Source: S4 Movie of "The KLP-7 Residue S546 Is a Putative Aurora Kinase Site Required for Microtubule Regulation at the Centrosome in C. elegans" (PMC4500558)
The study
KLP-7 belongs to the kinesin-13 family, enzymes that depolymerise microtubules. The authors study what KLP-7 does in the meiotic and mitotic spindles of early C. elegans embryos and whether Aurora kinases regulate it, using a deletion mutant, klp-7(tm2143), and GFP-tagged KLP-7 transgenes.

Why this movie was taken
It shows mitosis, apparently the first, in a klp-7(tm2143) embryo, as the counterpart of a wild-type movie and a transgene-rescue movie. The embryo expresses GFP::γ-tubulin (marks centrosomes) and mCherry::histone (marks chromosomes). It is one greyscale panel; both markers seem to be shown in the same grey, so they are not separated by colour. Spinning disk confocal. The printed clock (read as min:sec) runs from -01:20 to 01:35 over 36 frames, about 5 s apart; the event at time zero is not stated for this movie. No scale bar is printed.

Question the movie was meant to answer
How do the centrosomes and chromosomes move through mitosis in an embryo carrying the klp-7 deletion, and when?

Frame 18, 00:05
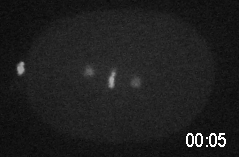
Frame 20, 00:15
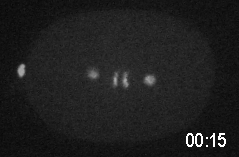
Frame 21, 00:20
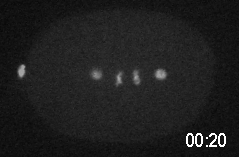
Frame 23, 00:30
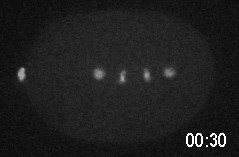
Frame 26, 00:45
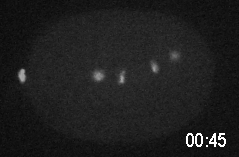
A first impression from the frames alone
The anterior pole is carried posteriorly during the burst, stays there, then retreats after 01:00. Seen: from 00:05 to 00:30 the anterior centrosome moves about 2.6 µm toward the posterior (embryo scaled to 50 µm), just when the poles jump apart. It stays there until about 01:00, then returns about 3.5 µm anteriorly by 01:30 with its chromatids, while the posterior pole makes little net axial progress. Inference: if the midzone had snapped fully, the anterior half should have recoiled toward its own cortex. Being towed posteriorly means either that links between the halves survived the burst, or that anterior pulling was very weak then. The 'break' may be partial yielding under strong posterior pull, with effective anterior pull arriving only near furrow onset. The notes record the pieces but not that they weigh against a clean break.

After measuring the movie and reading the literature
Front spindle pole follows rear, then retreats
In one worm embryo whose dividing spindle yields abruptly, the front pole first moves about 2.5 micrometres rearward and later retreats, but two embryos with intact spindles do this too and drift further, so it does not by itself show that the break is incomplete.

What is missing comes first: one mutant embryo, no microtubule channel, no severed spindle for comparison. The movement can be tested; its cause cannot.

In the C. elegans zygote, stronger posterior cortical pulling shifts the spindle rearward. Without KLP-7 the spindle gives way in anaphase. The first reader noticed that the anterior half still moves rearward during the burst and returns only later, and read this as evidence against a clean break.

The movement is real (1 of 1 mutant). The anterior pole moves 9.8 px, about 2.5 µm, toward the posterior, holds until about 01:00, then retreats 15.3 px, about 3.9 µm, while the posterior pole makes no net axial progress. Metaphase jitter is 0.26 px and the outline stays put, though late frames suffer from rolling and fading.

Carry followed by return is not mutant-specific: it occurs in 3 of 3 embryos. Wild type carries about 5.2 µm and retreats 2.4 µm; rescue carries 5.3 µm and retreats 3.4 µm. The match in timing is imperfect. Wild type makes 20 of its 23.1 px before time zero and none net in the next 45 s; only the rescue shares the mutant's carry after onset.

Coupling survives in a narrower form. In the first 45 s the anterior step follows the posterior step with r = 0.97 in the mutant, but also 0.89 and 0.81 in the intact controls, so correlation does not set the mutant apart. The slope does: 0.37 against 0.84 and 0.71. That fits a softened link. Against it, net carry per posterior travel is alike in mutant (0.22) and rescue (0.25), another rescue window gives slope 0.47, and metaphase correlation is low even in the intact rescue spindle (0.31). Shared timing or cytoplasmic drag remain possible. The mutant half-spindles also bend more, partly from before the burst.

The source paper already suggests partial loss: midzone tubulin about 0.67 of wild type, although the inset looks nearly empty. It plots only posterior centrosome speed; S1 Fig shows no anaphase midzone. Its Fig 2C stills show the carry without comment.

The nearest paper opened, PMC4557309, described central spindles that yield without breaking completely and suggested excessive pulling after KLP-7 depletion. PMC12621997 tracked both poles after SPD-1 loss and midzone ablation, but its plots could not be viewed. What is left as new is a step ratio in one embryo.

Verdict: observation confirmed; interpretation partly supported; low interest. Seen: the movement and the ratio. Untested: residual linkage and weak anterior pulling.

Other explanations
1. Complete break, with the anterior half carried by cytoplasmic drag, flow or shared anaphase timing (about 20%). For: the Fig 3A mutant inset shows almost no midzone signal; half-spindles bend more at the middle (hinge up to 38 degrees, SD 12.4, against 4.2 wild type and 5.2 rescue). Against: published severing is used to measure outward-pulling speed at both poles, while here the anterior pole moves posteriorly during fastest opening. About 19 degrees of the hinge is present from 00:05, because the plate was off-axis. No severed control here.

2. Weak anterior pulling that arrives late (about 10%). For: the retreat coincides with furrow onset. Against: both controls also return late, so no mutant-specific delay is needed; klp-7 loss is reported to raise centrosomal microtubules. It cannot be separated from residual linkage here and could coexist with it.

3. Drift or rolling artefact (about 5%). Against: edges are steady, and rotating a 14-degree tilt shifts a pole by under 1 px. Both poles brighten at 00:10-00:25, suggesting a z shift, which would not by itself move axial position.

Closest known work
Nearest: PMC4557309 (opened, passages). Central spindle yields in mid-anaphase but is NOT completely broken and recovers in efa-6 or bmk-1 RNAi, breaks without SPD-1, and strong pulling is suggested for the rupture after KLP-7 depletion. Same: partial yield versus rupture under pull. Differs: judged by CYK-4 signal and pole separation; no klp-7 test. Left as new: only the anterior pole's direction and step ratio in one klp-7 embryo.

PMC5053539 (opened, passages): in wild-type anaphase the spindle moves posteriorly, the posterior pole oscillates and the anterior pole stays relatively steady; severing measures both pole speeds. Same: posterior displacement. Differs: no klp-7.

PMC12621997 (opened, passages): both pole positions in control, spd-1(RNAi) and midzone-ablated zygotes; klp-7 loss blocks anaphase A. Same: the right measurement. Differs: no anterior-tow result in the text found; its plots could not be viewed and may contain the needed severed control.

PMC13712525 (opened, passages): posterior-enriched force generators give net posterior displacement; klp-7 RNAi, no anterior tow found. PMC2924899 (opened, passages): posterior-rich force generators; no klp-7.

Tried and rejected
Image or cell drift. Rotation foreshortening (under 1 px in the mutant). High step correlation as mutant-specific evidence: rejected, since both controls show it. Low metaphase correlation as a negative control: rejected, since the intact rescue spindle is also low (r = 0.31). Antiphase transverse movement as proof of coupling: r = -0.89 mutant, -0.50 wild type, -0.30 rescue, but independent oscillators could give it. Hinge angle as proof of a break: larger in the mutant but partly pre-existing. Fig 2C as a second mutant embryo: identity unclear. Absence of outward recoil could not be calibrated without a severed spindle.

